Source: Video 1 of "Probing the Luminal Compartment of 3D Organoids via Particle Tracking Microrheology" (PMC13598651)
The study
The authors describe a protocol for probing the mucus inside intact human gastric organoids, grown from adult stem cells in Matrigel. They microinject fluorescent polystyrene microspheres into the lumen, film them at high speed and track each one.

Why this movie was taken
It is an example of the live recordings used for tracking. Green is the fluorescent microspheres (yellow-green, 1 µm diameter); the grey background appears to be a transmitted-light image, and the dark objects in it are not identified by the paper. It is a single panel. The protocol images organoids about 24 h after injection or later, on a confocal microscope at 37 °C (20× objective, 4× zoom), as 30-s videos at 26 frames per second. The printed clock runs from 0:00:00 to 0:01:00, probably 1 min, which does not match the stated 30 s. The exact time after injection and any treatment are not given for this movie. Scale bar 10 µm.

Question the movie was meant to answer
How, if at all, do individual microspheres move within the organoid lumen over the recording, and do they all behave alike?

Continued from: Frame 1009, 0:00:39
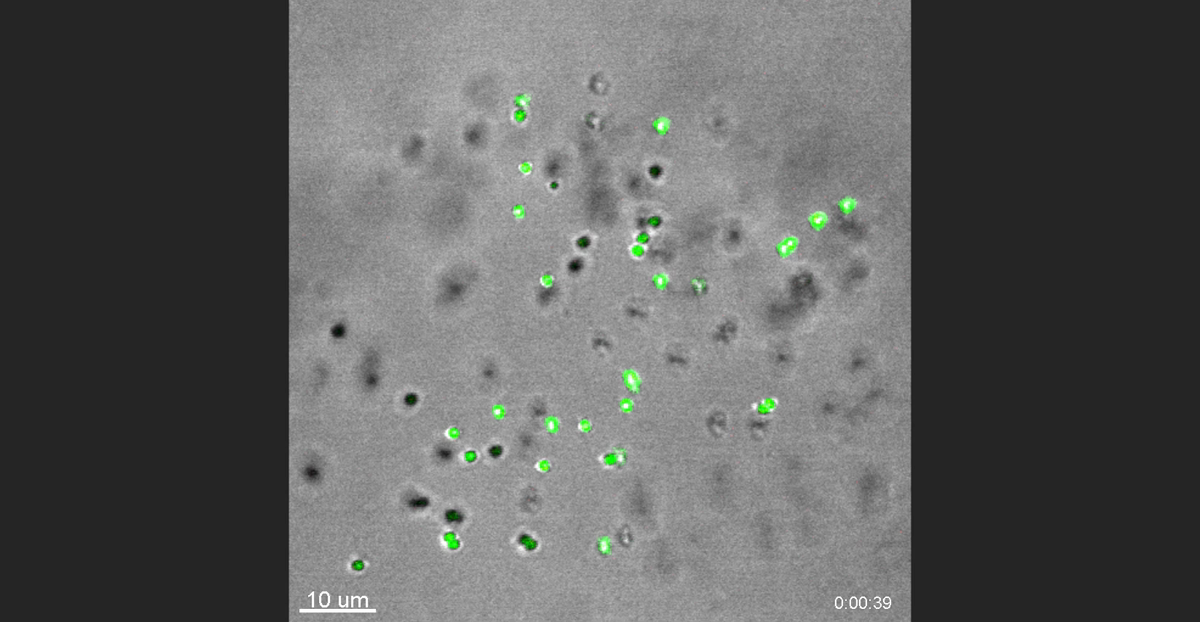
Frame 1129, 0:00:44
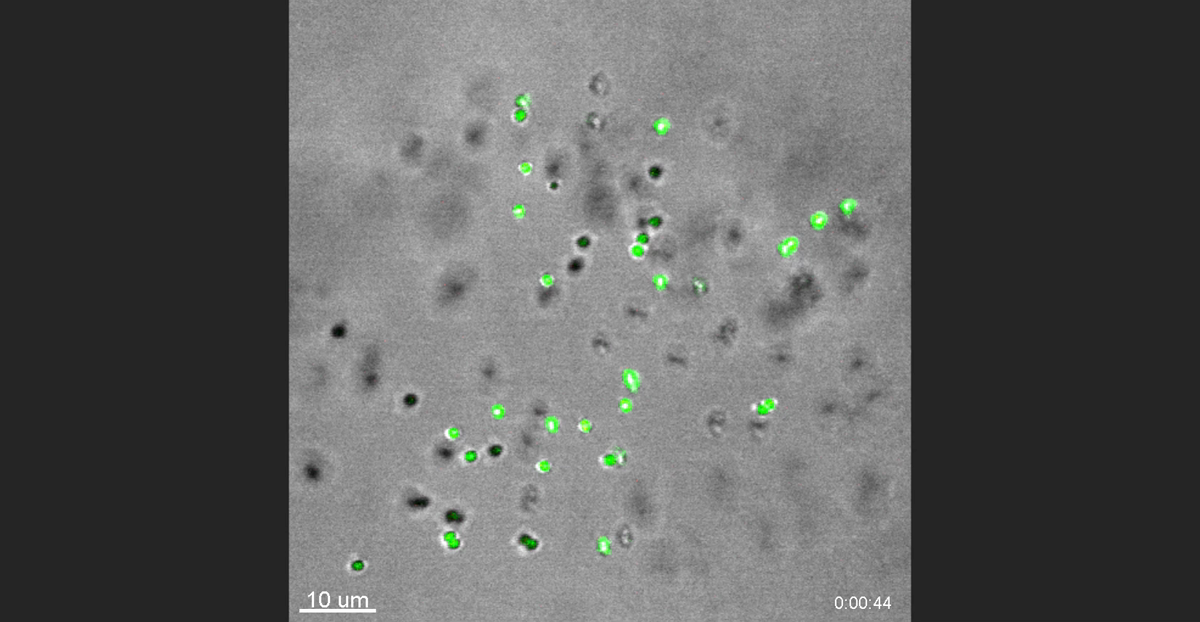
The luminal contents did not visibly change over these five seconds. The microspheres stay within about 0.2–0.3 µm of their places, touching pairs keep their orientation, and any offset shared by the beads is at the measurement limit. A free bead in water at 37 °C would typically have wandered more than 3 µm. No hop appears in about 44 s by the clock, which continues to favour elastic caging, probably by mucins.

Gravity adds little to that case here. Polystyrene is slightly denser than water, but a free 1 µm bead would sink only about 0.04 µm per second, so the unchanged focus does not test settling over this interval. Nor does the spread of beads over several depths: in watery fluid, thermal motion would keep such light beads spread through roughly the lowest 15 µm above the lumen floor even after a day. Beads held much higher than that would point to suspension in a gel, but the movie shows neither the floor nor the depth range. All trackable beads still behave alike at this resolution.

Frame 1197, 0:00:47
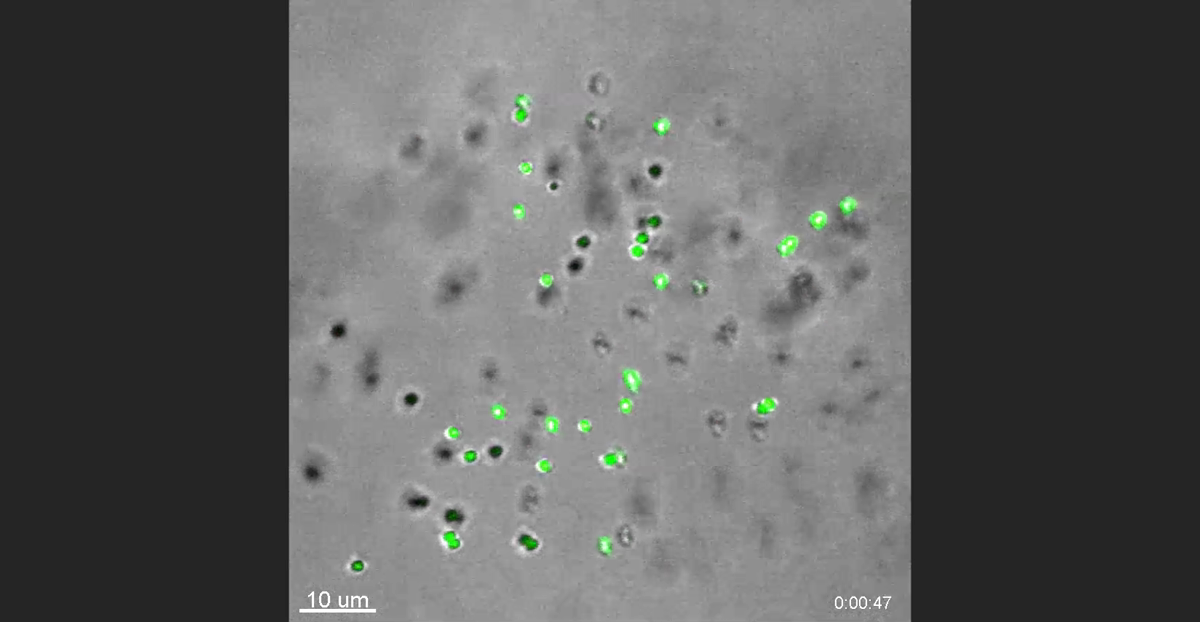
The luminal contents did not visibly change over these three seconds. The microspheres stay within about 0.2–0.3 µm of their places and touching pairs keep their orientation, whereas a free bead in water at 37 °C would typically have wandered nearly 3 µm.

The larger irregular dark bodies, several micrometres across, also keep their shape, contrast and place among the beads. If some are shed cell debris rather than out-of-focus bead clusters, the organoid's own material is held as firmly as the polystyrene. That would make bead stickiness alone a less complete explanation and favour a continuous gel, probably of mucin, though debris can also adhere to mucus and larger bodies diffuse more slowly anyway. No bead has visibly hopped in about 47 s by the clock, and all trackable beads still behave alike at this resolution.

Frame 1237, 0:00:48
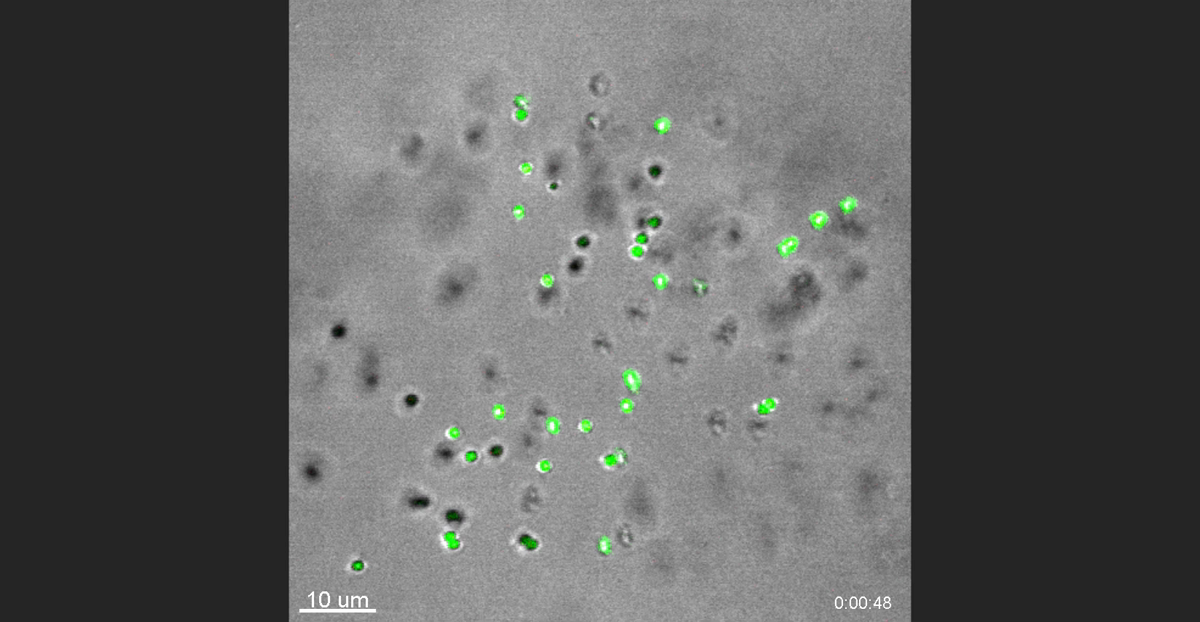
The luminal contents did not visibly change over about one second. The microspheres stay within roughly 0.2–0.3 µm of their places, touching pairs keep their orientation, and averaging over many beads leaves no shared offset larger than about 0.04 µm, so neither flow nor wall movement is detectable.

No bead makes a visible excursion and return within this second, and the scatter over fractions of a second is about as large as that seen over tens of seconds. A loose cage would let beads roam before turning back, so any free space around them is probably much smaller than a bead. That fits a tight or sticky mesh, probably of mucin. Measurement noise could create the same flat scatter, however, so the true cage size may be smaller still. All trackable beads still behave alike at this resolution.

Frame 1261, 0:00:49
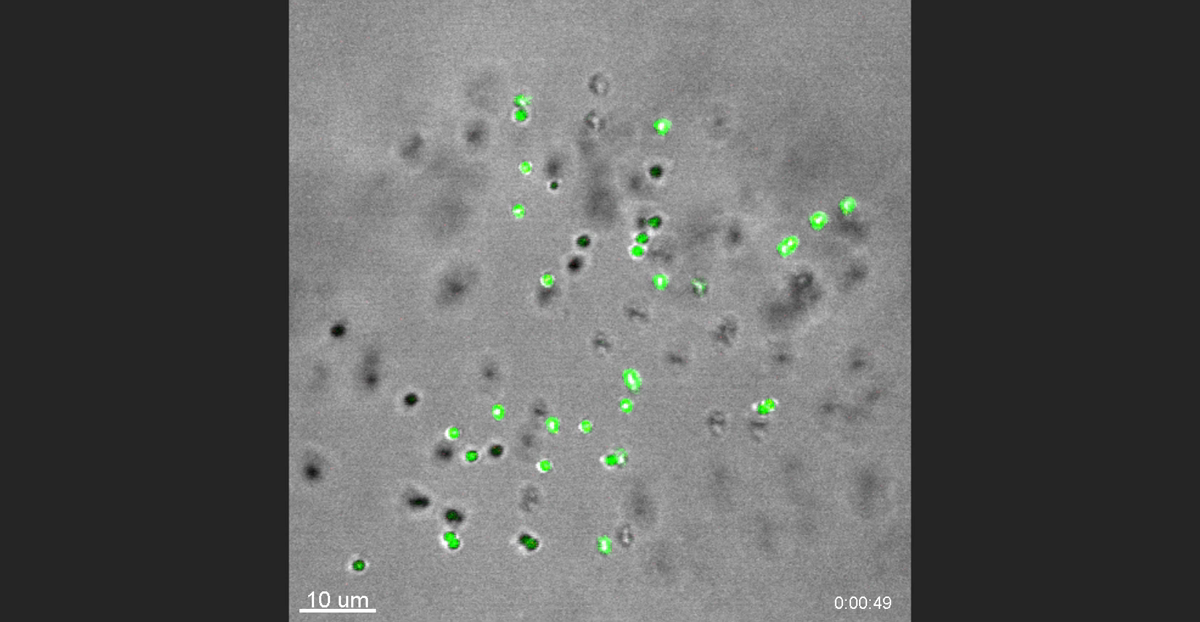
The luminal contents did not visibly change over about one second. The microspheres stay within roughly 0.2 µm of their places, small offsets come and go without building up, and touching pairs keep their orientation. In water at 37 °C, a free 1 µm bead would typically have wandered about 1.5 µm.

The movie has now run roughly 1,260 frames in 49 s by the clock, close to the stated 26 frames per second. The clock is therefore probably near real time, which weakens the earlier worry that it runs twice too fast, although re-encoding could mislead. Confinement for nearly 50 s without a visible hop continues to favour elastic caging, probably by mucins, and all trackable beads still behave alike at this resolution.

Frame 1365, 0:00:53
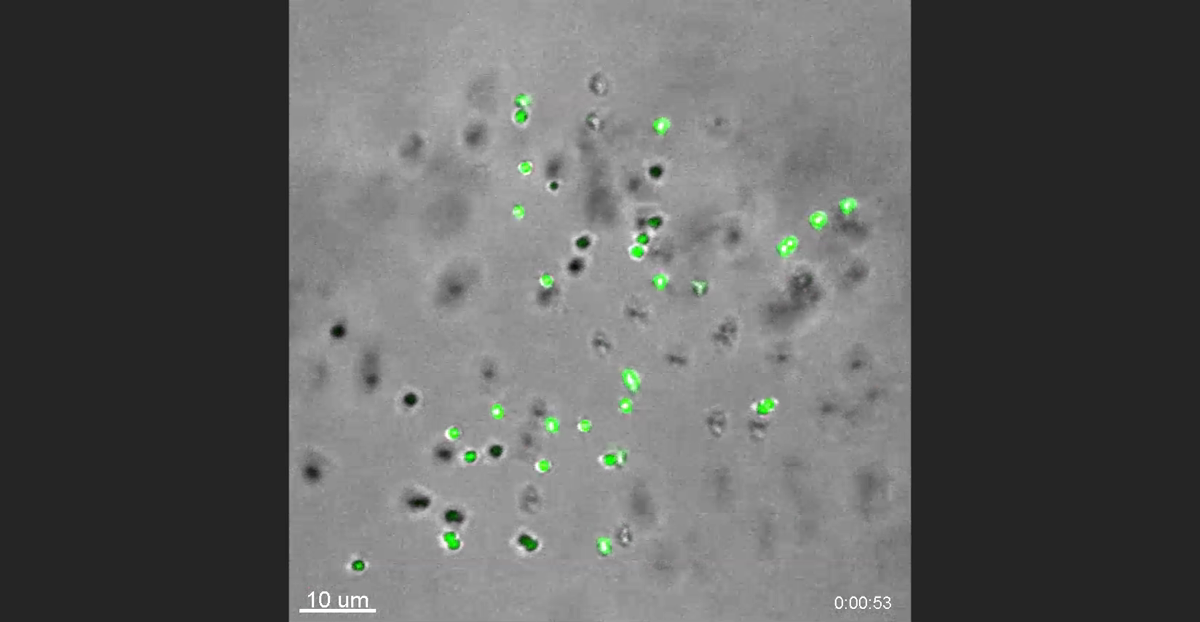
The luminal contents did not visibly change over these four seconds. The microspheres stay within about 0.2 µm of their places and touching pairs keep their orientation, whereas a free bead in water at 37 °C would typically have wandered about 3 µm. Microspheres and dark bodies may share a sideways offset of about 0.02–0.04 µm, too small to separate flow or wall movement from stage jitter.

Confinement for about 53 s without a visible hop continues to favour elastic caging, probably by mucins. What would stiffen such a gel here is open. In other work, purified gastric mucin gels below about pH 4 (PMC3794295), but human gastric organoids grown from adult stem cells usually have few or no acid-secreting parietal cells (PMC13672061). If this lumen is near neutral, mucin concentration and cross-linking, or bead adhesion, would be likelier causes than acid; the movie does not report pH. All trackable beads still behave alike at this resolution.

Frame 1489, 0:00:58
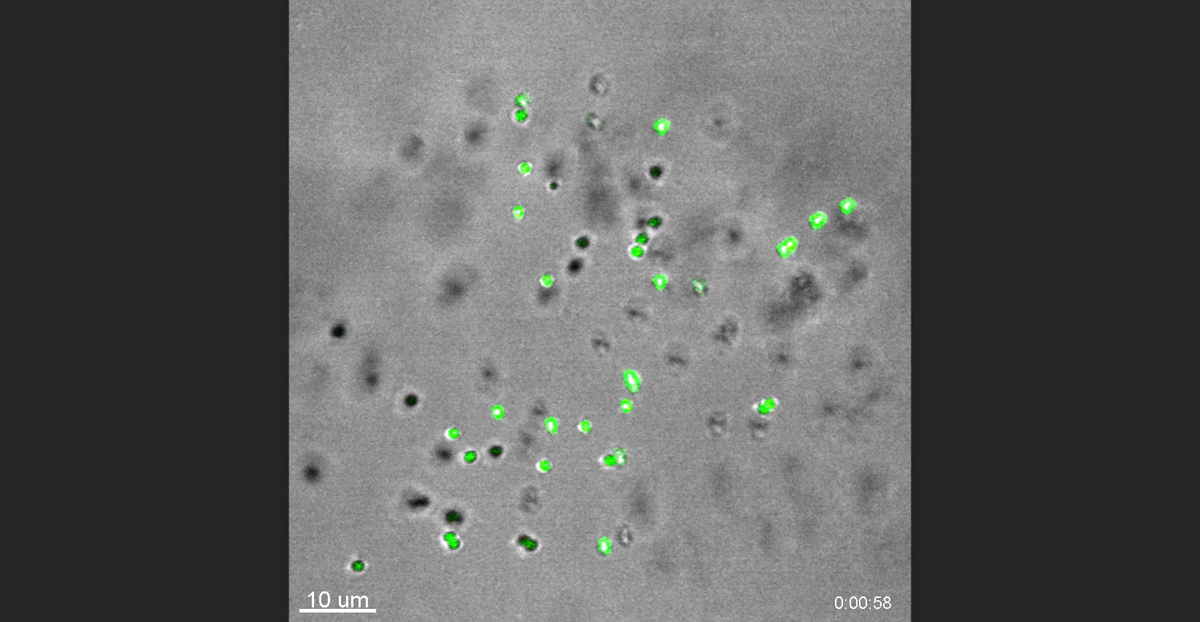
The luminal contents still hold the microspheres over these five seconds, but the whole region makes a very small move together: beads and dark bodies at different depths shift by about 0.05 µm in the same direction. Because everything moves alike and spacings do not change, this is slight drift of the organoid or stage rather than flow past the beads or loosening of the gel. Individual microspheres stay within about 0.2–0.3 µm of their places and touching pairs keep their orientation, whereas a free bead in water at 37 °C would typically have wandered more than 3 µm, and about 12 µm since the start.

After about 58 s without a visible hop, elastic caging, probably by mucins, remains the best reading. To the movie's question, the answer so far is that all trackable beads are confined alike.

Such a gel would probably also hold passive particles of bacterial size, part of how mucus protects gastric epithelium. In other work, Helicobacter pylori raises the local pH with urease, which loosens gastric mucin enough to swim through (PMC3794295); nothing here tests that.

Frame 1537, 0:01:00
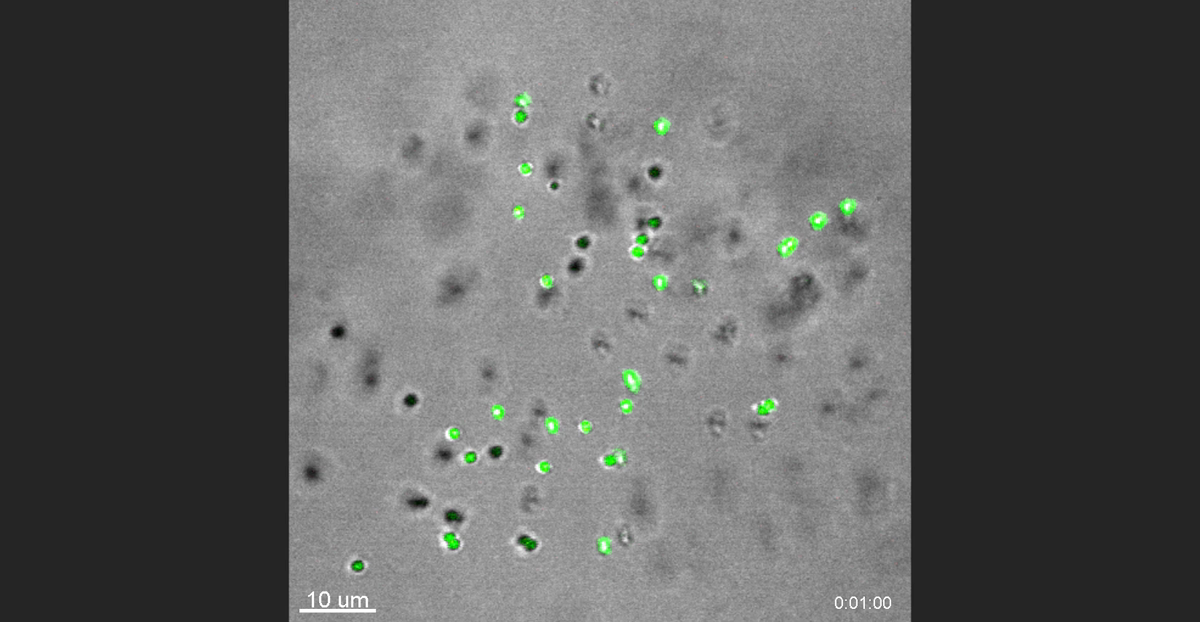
The luminal contents did not visibly change over these last two seconds. The microspheres stay within about 0.2 µm of their places, touching pairs keep their orientation, and no bead hops, whereas a free bead in water at 37 °C would typically have wandered more than 2 µm, and about 12–13 µm over the full minute. The slight shared drift seen just before does not clearly continue.

If simple diffusion explained such scatter over a minute, it would have to be at least about a thousandfold slower than in water. Once the shared drift is removed, mean squared displacement grows only about 1.2-fold between one second and 45 s, where free diffusion would raise it more than fortyfold. That fits elastic caging better, probably in a mucin gel too fine or too sticky for 1 µm beads. So, to the movie's question, every trackable bead is confined, singles and pairs alike, with no mobile subgroup. Most scatter by about 0.04–0.05 µm along each axis, so no large difference between their cages is evident. What remains open is how much of that scatter is measurement noise, which could hide differences in stiffness, and whether mesh size or adhesion holds the beads.

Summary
A gastric organoid is a closed epithelial sac. In gastric epithelium generally, mucous cells secrete mucins that swell into a gel, and without an outlet this can fill the lumen. Injected 1 µm microspheres are jostled by heat, and the gel sets how far they wander.

At 0:00:00 roughly thirty fluorescent microspheres lie scattered as singles, touching pairs and small clusters, among dark bodies at several depths. From then until 0:01:00 the luminal contents hold this arrangement. Microspheres stay within about 0.2–0.3 µm of their places, with a typical scatter of only 0.04–0.05 µm along each axis, whereas free beads in water at 37 °C would typically wander about 1.5 µm in one second and 12–13 µm in a minute. No bead visibly hops and pairs keep their orientation. The only collective change is a drift of about 0.05 µm near 0:00:53–0:00:56, shared by beads and dark bodies, which fits slight stage or whole-organoid movement rather than flow. Scatter that hardly grows with time favours elastic caging, probably by mucins too fine for the beads or sticking to them. If the scatter is thermal, the cages have an elastic modulus of at least about 0.25 Pa. An extremely viscous fluid is less likely but not excluded.

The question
Largely answered. Every trackable microsphere stays confined, singles and pairs alike, with no freely mobile subgroup. Comparing 0:00:00 with 0:00:12, 0:00:36, 0:00:48 and 0:01:00 shows the same constellation, with offsets of only a fraction of a bead diameter; the closely spaced frames near 0:00:01 and 0:00:48 show no large, rapid excursions either. Mean squared displacement grows only about 1.2-fold between one second and 45 s after the shared drift is removed.

Nearly all beads also scatter alike. Of 26 tracked spots, 24 lie between 0.037 and 0.049 µm per axis; the two larger values come from blurred or ragged bead clusters, where their true motion is least certain. Because measurement noise is part of this scatter, modest differences in local stiffness could remain hidden. The frames also show no epithelial wall, so the luminal location rests on the injection protocol.

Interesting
1. Beads that do not travel now are nevertheless spread across about 80 µm. Injection may have loosened or diluted the mucus, which then recovered around them, or the gel may remodel over hours. Dispersal is certain, its cause a guess. Filming from injection through 24 h would test this.

2. Irregular dark bodies several micrometres across stay as still as the beads. If they are shed cell debris, the gel also retains the organoid's own material, making bead stickiness alone a less complete explanation. Their stillness is clear, their identity uncertain. Live staining for DNA, membrane and mucin, with focal stacks, would identify them.

3. Well-separated beads are all held, suggesting continuous confining material, probably a mucin gel (moderate confidence). In human cervicovaginal mucus, non-adhesive 1 µm beads are held while beads of 500 nm and smaller are not (PMC2627937). Smaller and non-adhesive beads would separate mesh size from stickiness here, and a mucin-reducing agent should free the beads if disulphide-linked mucins hold them. Mucin staining would also help exclude Matrigel.

